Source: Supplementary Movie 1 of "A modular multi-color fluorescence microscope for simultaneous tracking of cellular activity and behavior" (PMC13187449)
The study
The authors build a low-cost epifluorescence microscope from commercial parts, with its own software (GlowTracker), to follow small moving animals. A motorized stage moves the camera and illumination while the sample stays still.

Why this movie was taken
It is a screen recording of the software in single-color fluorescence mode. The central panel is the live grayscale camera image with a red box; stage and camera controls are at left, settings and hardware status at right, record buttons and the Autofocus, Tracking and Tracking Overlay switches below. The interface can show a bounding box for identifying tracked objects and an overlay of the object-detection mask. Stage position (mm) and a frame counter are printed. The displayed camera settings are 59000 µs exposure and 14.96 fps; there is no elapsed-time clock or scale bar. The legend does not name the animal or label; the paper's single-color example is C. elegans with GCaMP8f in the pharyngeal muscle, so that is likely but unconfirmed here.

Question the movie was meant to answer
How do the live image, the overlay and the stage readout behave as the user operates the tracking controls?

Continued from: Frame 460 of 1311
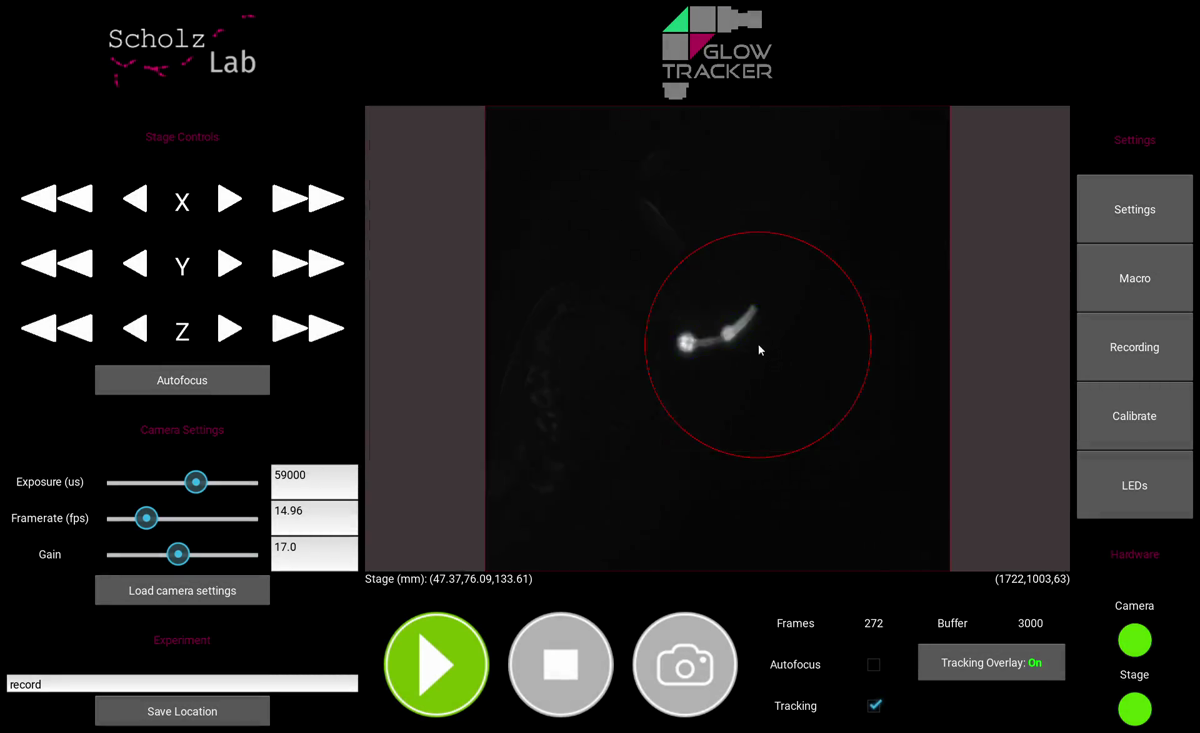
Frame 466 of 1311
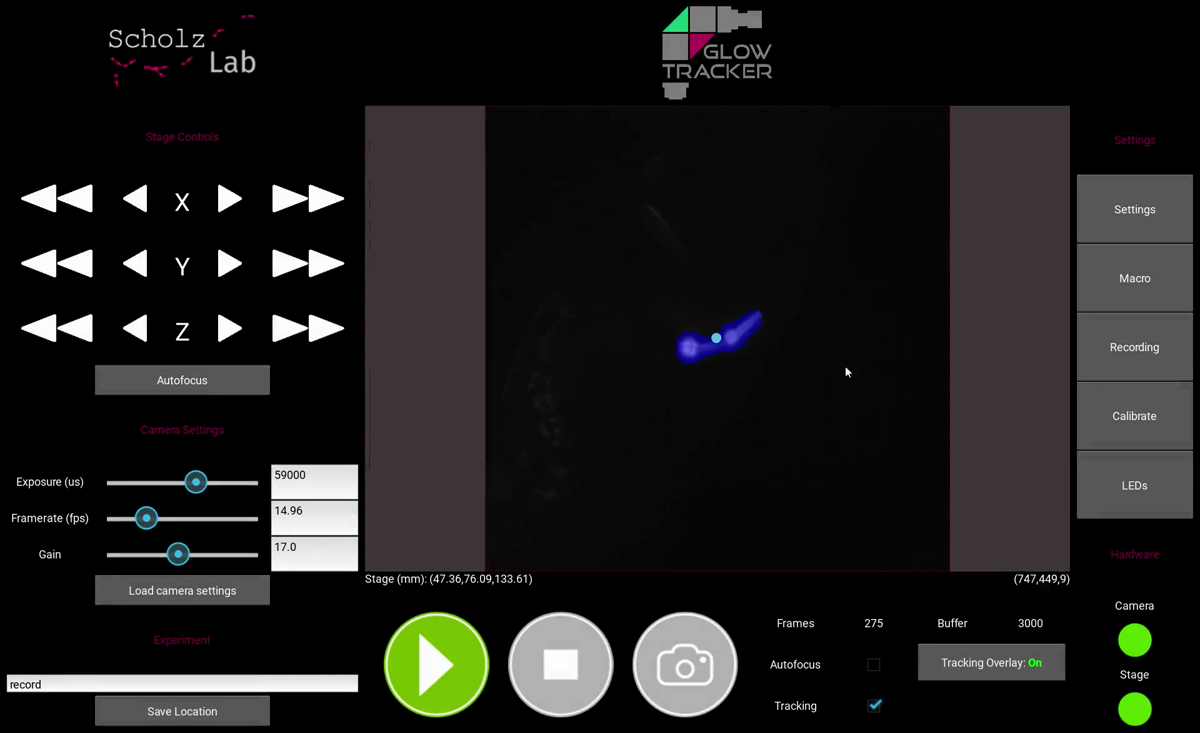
The worm makes only a slight nose movement here, while the tracker begins to recognise its pharynx as one object. Over three camera frames (about 0.2 s) the procorpus unbends by roughly 5 degrees relative to the isthmus, probably as the anterior muscles on the bent side relax. The change is small, and the overlay obscures the nose tip.

The detection mask spans terminal bulb, isthmus and corpus but leaves out the faint trunk patch. Even the dim, thin isthmus stands out enough to link the two bulbs. The position marker lies on the inner side of the bend, where the centre of a curved object would fall. Head swings could therefore shift the target, and move the stage, without any crawling.

The pharynx drifts with the background streak by about 0.01 mm, matching the X change from 47.37 to 47.36, and the marker ends at the centre of view. That drift is a fine stage correction rather than crawling. The overlay alters apparent brightness, so calcium cannot be compared with earlier frames.

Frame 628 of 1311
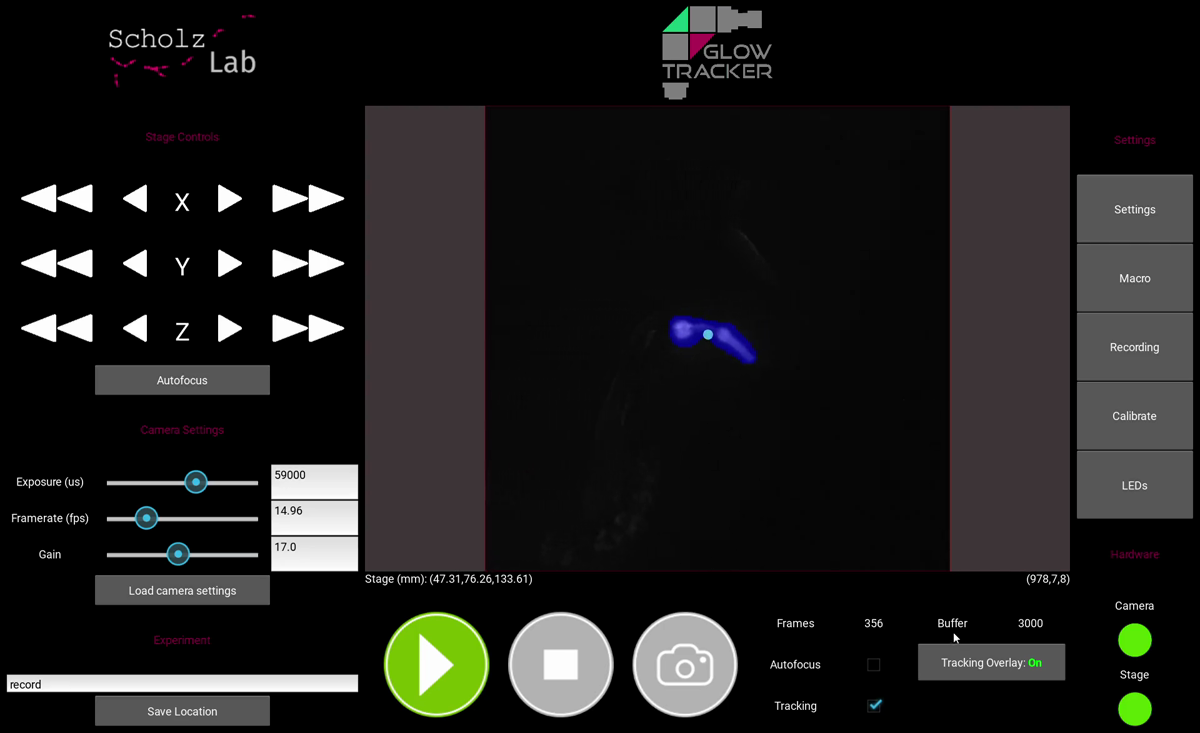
The worm reverses here, and for the first time the stage follows real locomotion. For about 2.7 s (40 camera frames) it stays put while the nose slowly swings and the corpus straightens against the isthmus. The stage does not move, so small head swings alone need not trigger it, as I had suggested they might.

Over the next 2.7 s the stage advances from 47.36, 76.09 to 47.31, 76.26 mm, about 0.18 mm at roughly 0.065 mm/s, while the pharynx stays centred. The background streak, probably fixed in the substrate, slides noseward past the head; against it the terminal bulb travels tail-first by about 1.2 pharynx lengths, matching the stage. The trunk patch also retreats along the curved body, as expected if the whole animal is backing up.

Meanwhile the corpus bends to the opposite side, probably through opposing head muscles. In other work, AVA interneurons and A-type motor neurons drive reversals [PMC5780044]; the trigger here, perhaps spontaneous or light-evoked, is unknown. The bulb's brightness remains readable through the overlay and varies by only 1 to 2 percent from view to view, so no pumping-linked flash is evident.

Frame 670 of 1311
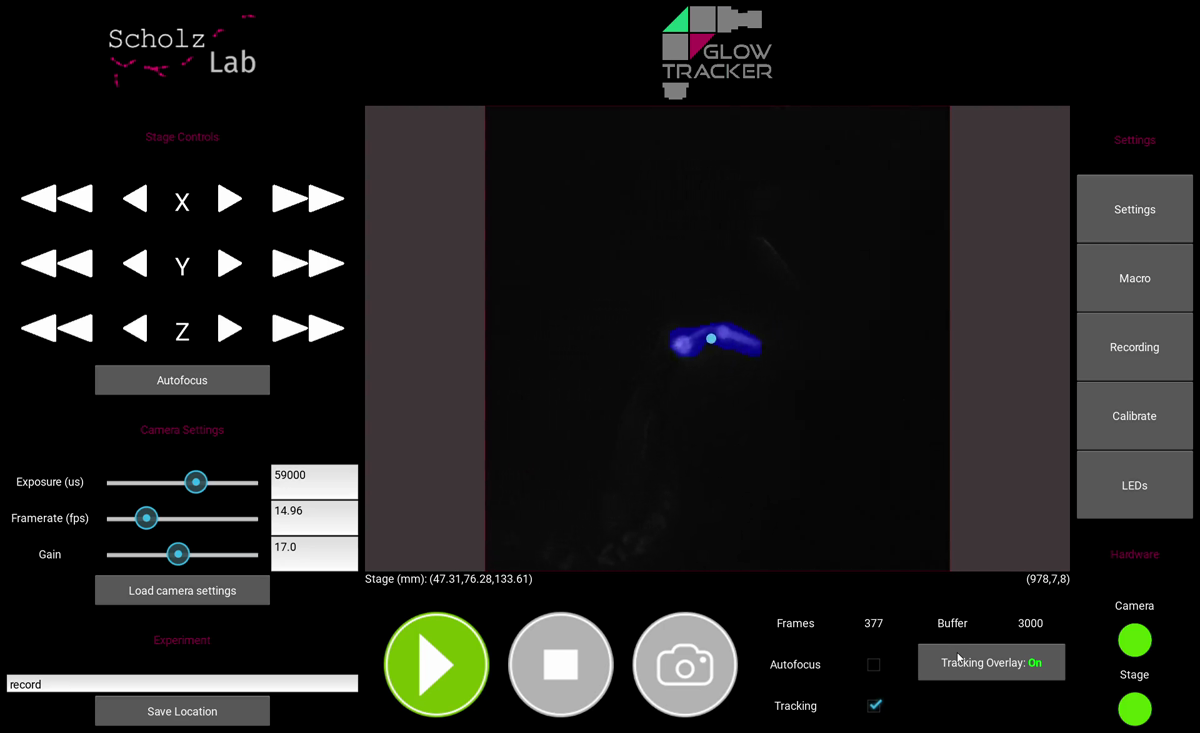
The worm's reversal pauses and then resumes. After a last small slip the terminal bulb stands still against the background streak for about 0.8 s, while the head stays active. In the final third of a second the bulb backs up again by about 0.2 of a pharynx length, as fast as before. The stage readout gains only 0.02 mm net over the 1.4 s (21 camera frames) because most of that time the worm was stalled. The backward drive was therefore probably interrupted, not fading.

During the first half second the procorpus bends more sharply toward the side it was already on, then unbends over roughly the next half second, probably as head muscles on that side contract and relax. As backing resumes, the terminal bulb tips toward the trunk side and the isthmus tilts with it, leaving the pharynx arched at the metacorpus: the neck is being drawn back into the curve of the body.

The mask keeps the pharynx whole through these bends and stays near the centre of view. Beneath it the bulb's brightness is nearly steady, giving no sign of pumping.

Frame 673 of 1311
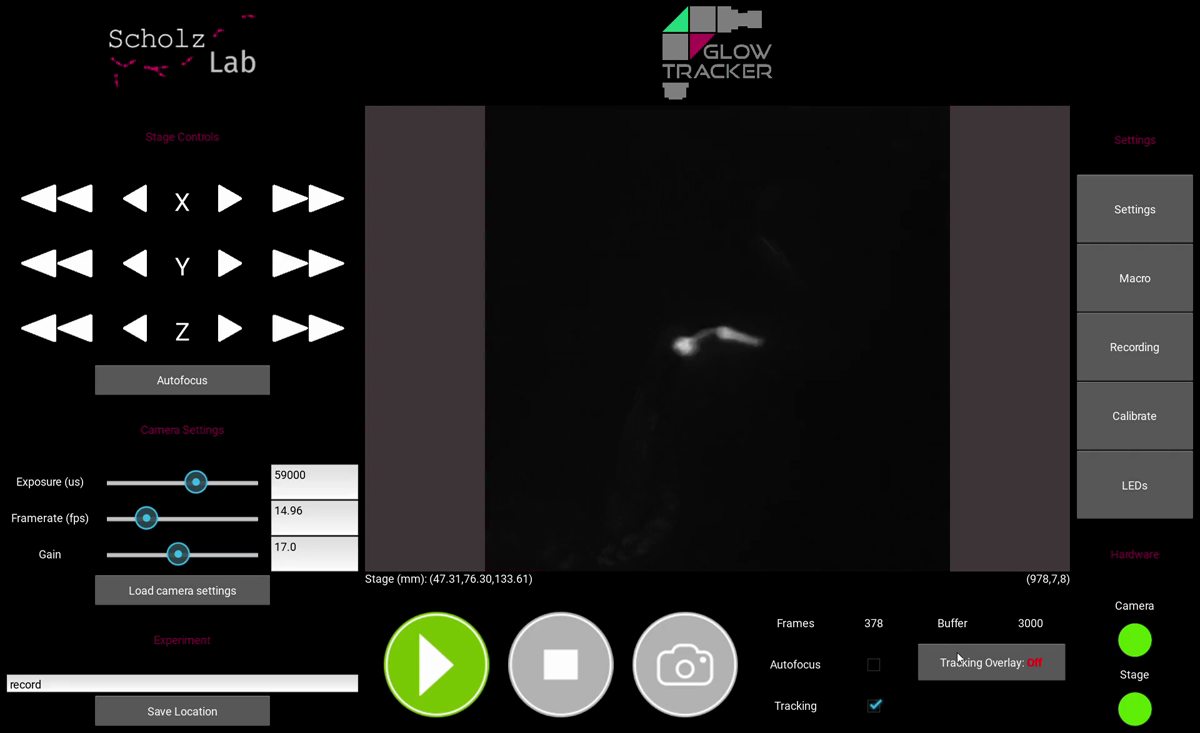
The worm hardly changes over this single camera frame (about 0.07 s), but switching off the overlay uncovers its pharynx with tracking still on. Terminal bulb, isthmus and corpus keep the arched posture seen beneath the mask, and the faint trunk runs off behind the bulb at a steep angle, so the body is sharply curved at the neck, probably by body-wall muscles contracting on the inner side.

The Y readout rises from 76.28 to 76.30 mm in one step, while the background streak shifts by only a few micrometres between these two views, so readout and image are slightly out of step. The step fits the backing that resumed just before and is no separate burst of locomotion.

The terminal bulb again outshines the corpus and the thin isthmus is dimmest. One frame cannot show a pump or a calcium transient.

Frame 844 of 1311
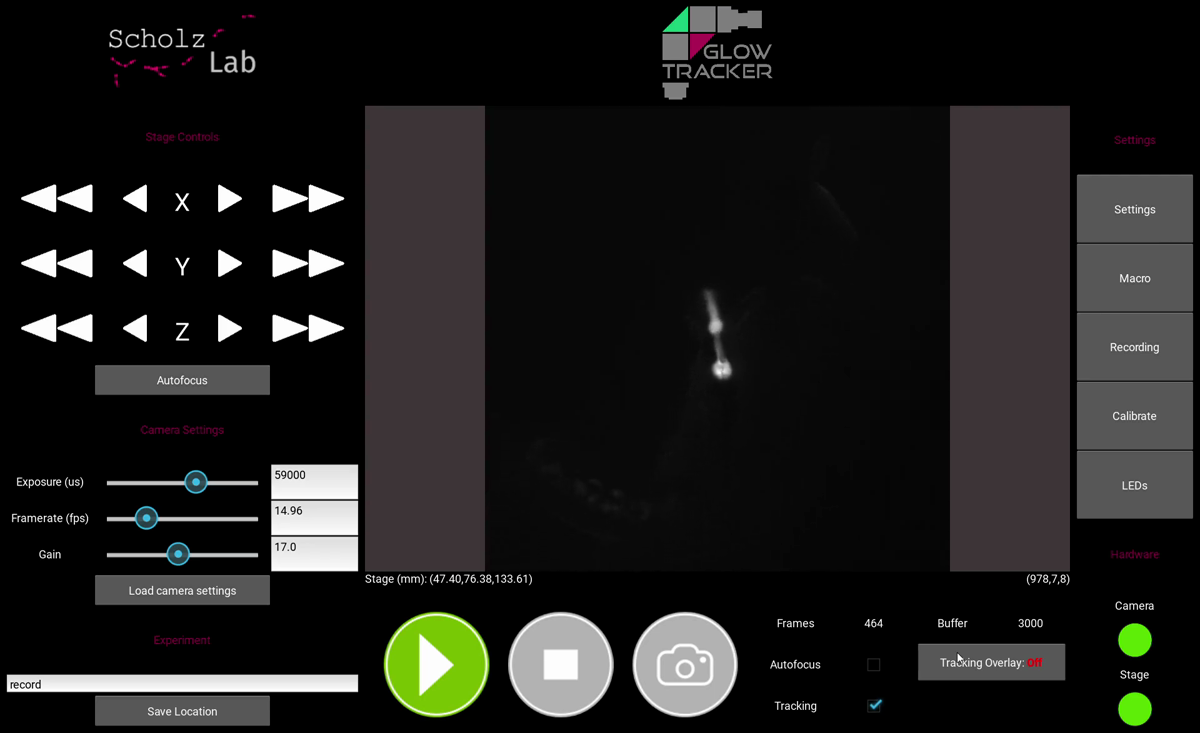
The worm keeps backing up, slowly and in two bouts. Over 5.7 s (86 camera frames) the terminal bulb retreats tailward by nearly a pharynx length against the background streak, roughly 0.02 mm/s on average, and the granular trunk patch slides farther back along the curving body. The bulb backs for about 2 s, stands still for about 1 s, backs again for about 2 s at nearly 0.04 mm/s, then stops in the last half second, so the backward drive is probably ending.

The head meanwhile makes two full swings. The isthmus rotates some 75 degrees as the bulb backs into line with the trunk. The corpus bends one way, then the other during the pause, back again, and finally swings about 75 degrees across in the last second, probably as opposing head muscles are excited in turn. The stage's late shift in X (47.35 to 47.40 mm over about 2 s) matches the bulb's own retreat: the body path has curved round, so tailward now lies along X. It need not reflect head swings.

The bulb's lobes sharpen at constant Z, probably through head roll or depth. With the overlay off, total pharyngeal fluorescence stays within about 5 percent and shows no fast pulses, so pumping-linked calcium flashes are not evident.

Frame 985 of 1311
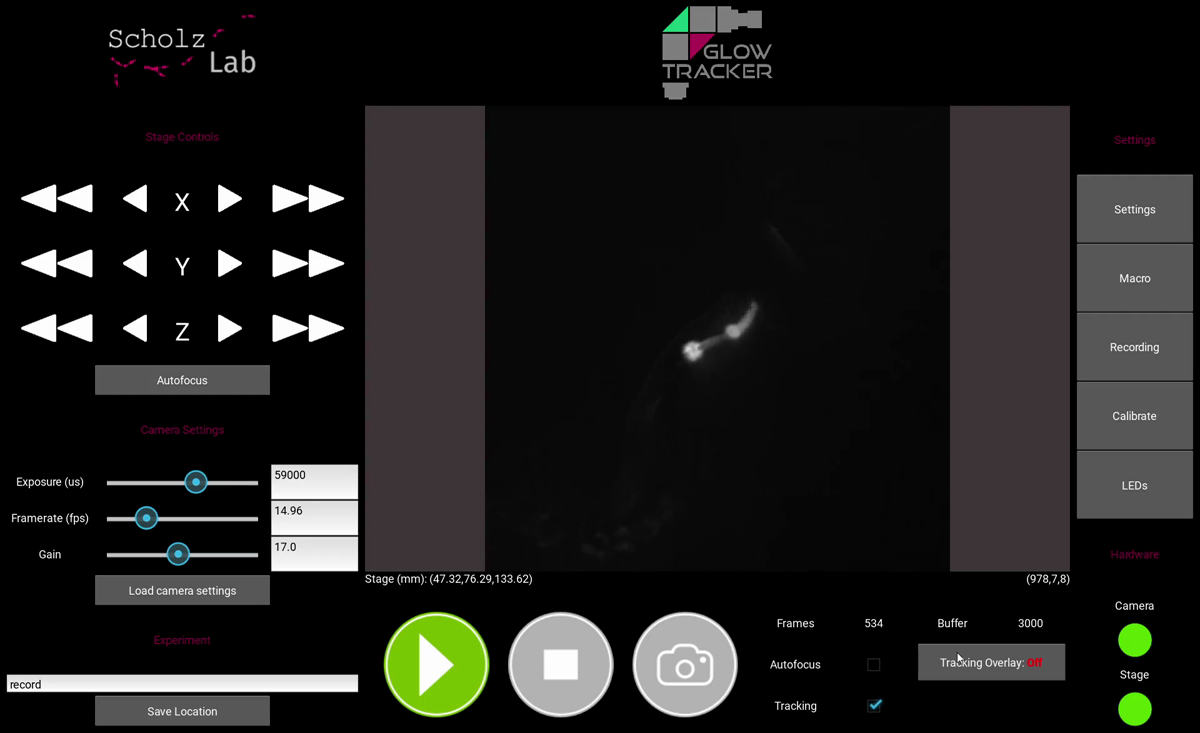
The worm ends its reversal and sets off forward again, back along its own track. During the first 0.7 s or so of this 4.7 s interval (70 camera frames), the terminal bulb barely moves while the corpus swings sharply to the opposite side. The bulb then moves noseward relative to the background streak by about 0.7 of a pharynx length, roughly 0.025 mm/s, and the granular trunk patch follows around the body curve. The bulb stays within a twentieth to a sixth of a pharynx length of the path it took while backing, and the stage retraces from 47.39, 76.38 to 47.32, 76.29 mm, keeping the pharynx near the centre.

The isthmus rotates about 70 degrees, ending at nearly the angle it had when backing through the same place, so the worm has not turned onto a new heading. Meanwhile the corpus swings about once a second and finally curves the other way, probably through opposing head muscles. In other work, forward drive runs through AVB interneurons and B-type motor neurons [PMC5780044]; a switch to that circuit is inferred here.

The bulb's lobes blur and it dims by about 6 percent while Z reads 133.59 mm, then recover at 133.62, so focus explains this without a calcium change. No fast fluorescence pulses appear.

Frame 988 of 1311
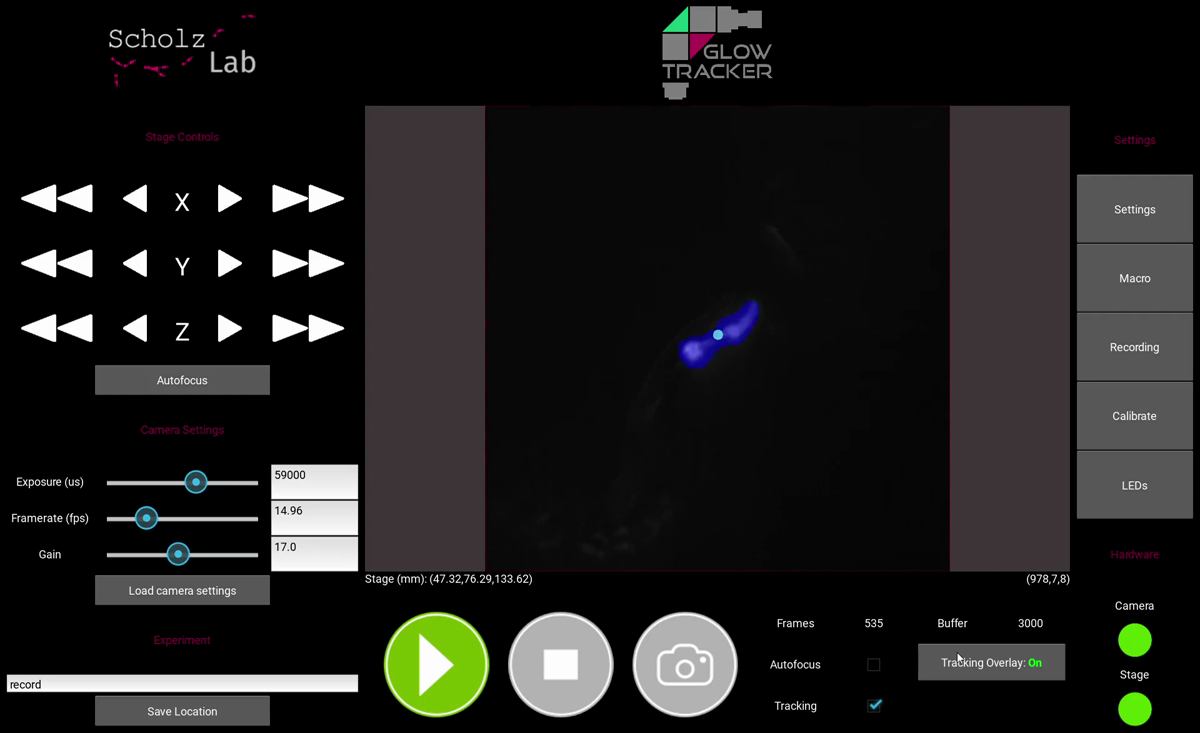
The worm holds its posture over this single camera frame (534 to 535, about 0.07 s): the isthmus keeps its direction, the nose remains curved, and neither bulb nor trunk patch shifts measurably against the background streak. At its recent 0.02 to 0.03 mm/s, it would crawl only about 0.002 mm in that time, so this does not show that forward movement has stopped.

The restored overlay shows that the tracker still holds the whole pharynx as one object after the reversal and the return forward, excluding the faint trunk. The marker sits on the isthmus near the centre of view, between terminal bulb and corpus. A swinging corpus would displace this centre somewhat even with the terminal bulb still, though the stage movement so far is accounted for by the bulb's own travel. The mask extends beyond the muscle's edges, so its width cannot be read as contraction; the muscle's brightness remains visible beneath it, but one frame cannot show a calcium change.

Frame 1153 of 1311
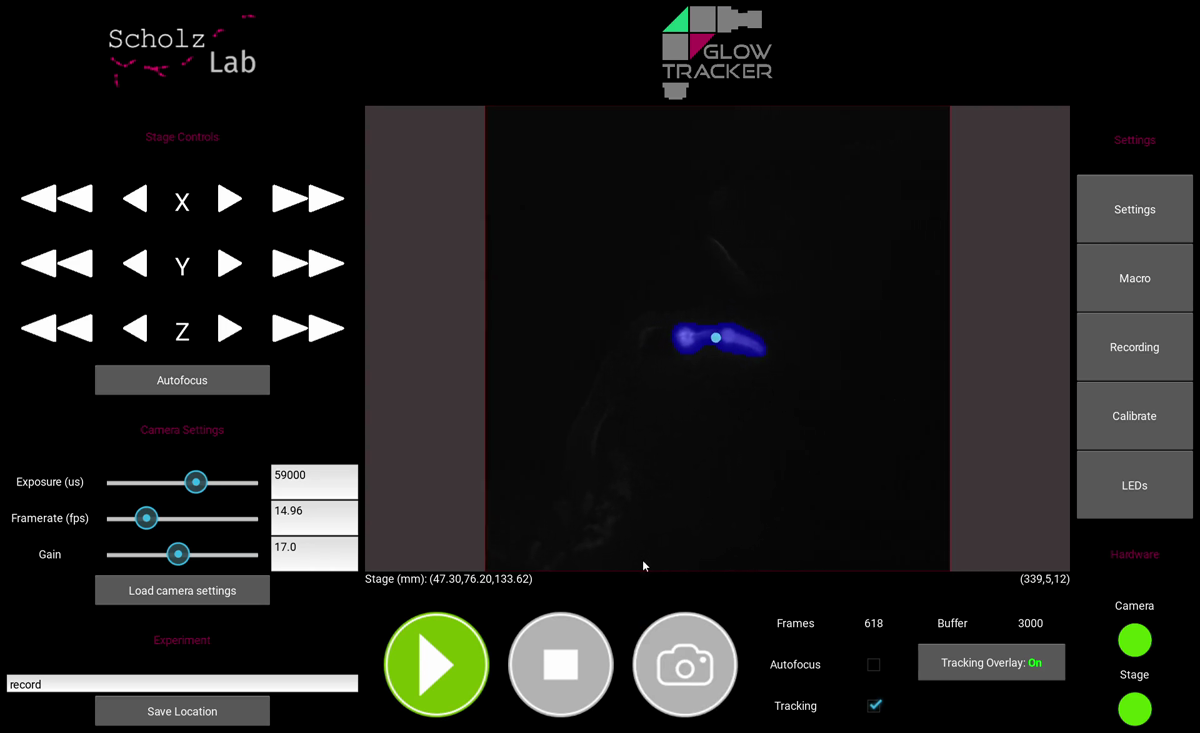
The worm continues forward, still close to the track it backed along. Over 5.5 s (83 camera frames) the terminal bulb gains about two-thirds of a pharynx length on the background streak, while the stage moves 0.09 mm to 47.30, 76.20, both roughly 0.017 mm/s. The granular trunk patch follows around the body's sharp curve. The bulb passes within about a seventh of a pharynx length of its reversal path, but by the end the isthmus points some 30 degrees away from its angle there, so only the neck's direction has changed.

The nose moves much faster than the body. In the first 1.8 s the corpus swings some 60 degrees to one side and back. It then keeps swinging about once a second through smaller arcs, each time toward the trunk's concave side and back, while the isthmus slowly rotates about 25 degrees. The quick swings look foraging-like and the slow rotation like an undulation entering the neck, probably from opposing head muscles. Slow progress with frequent head movement would fit dwelling on food, still unproven.

The readout changes by no more than 0.01 mm during the first swing to the side, so the tracker apparently tolerates modest head movements. The mask holds the pharynx whole, and the bulb beneath it varies by only about 1 percent from view to view, with no sign of pumping.

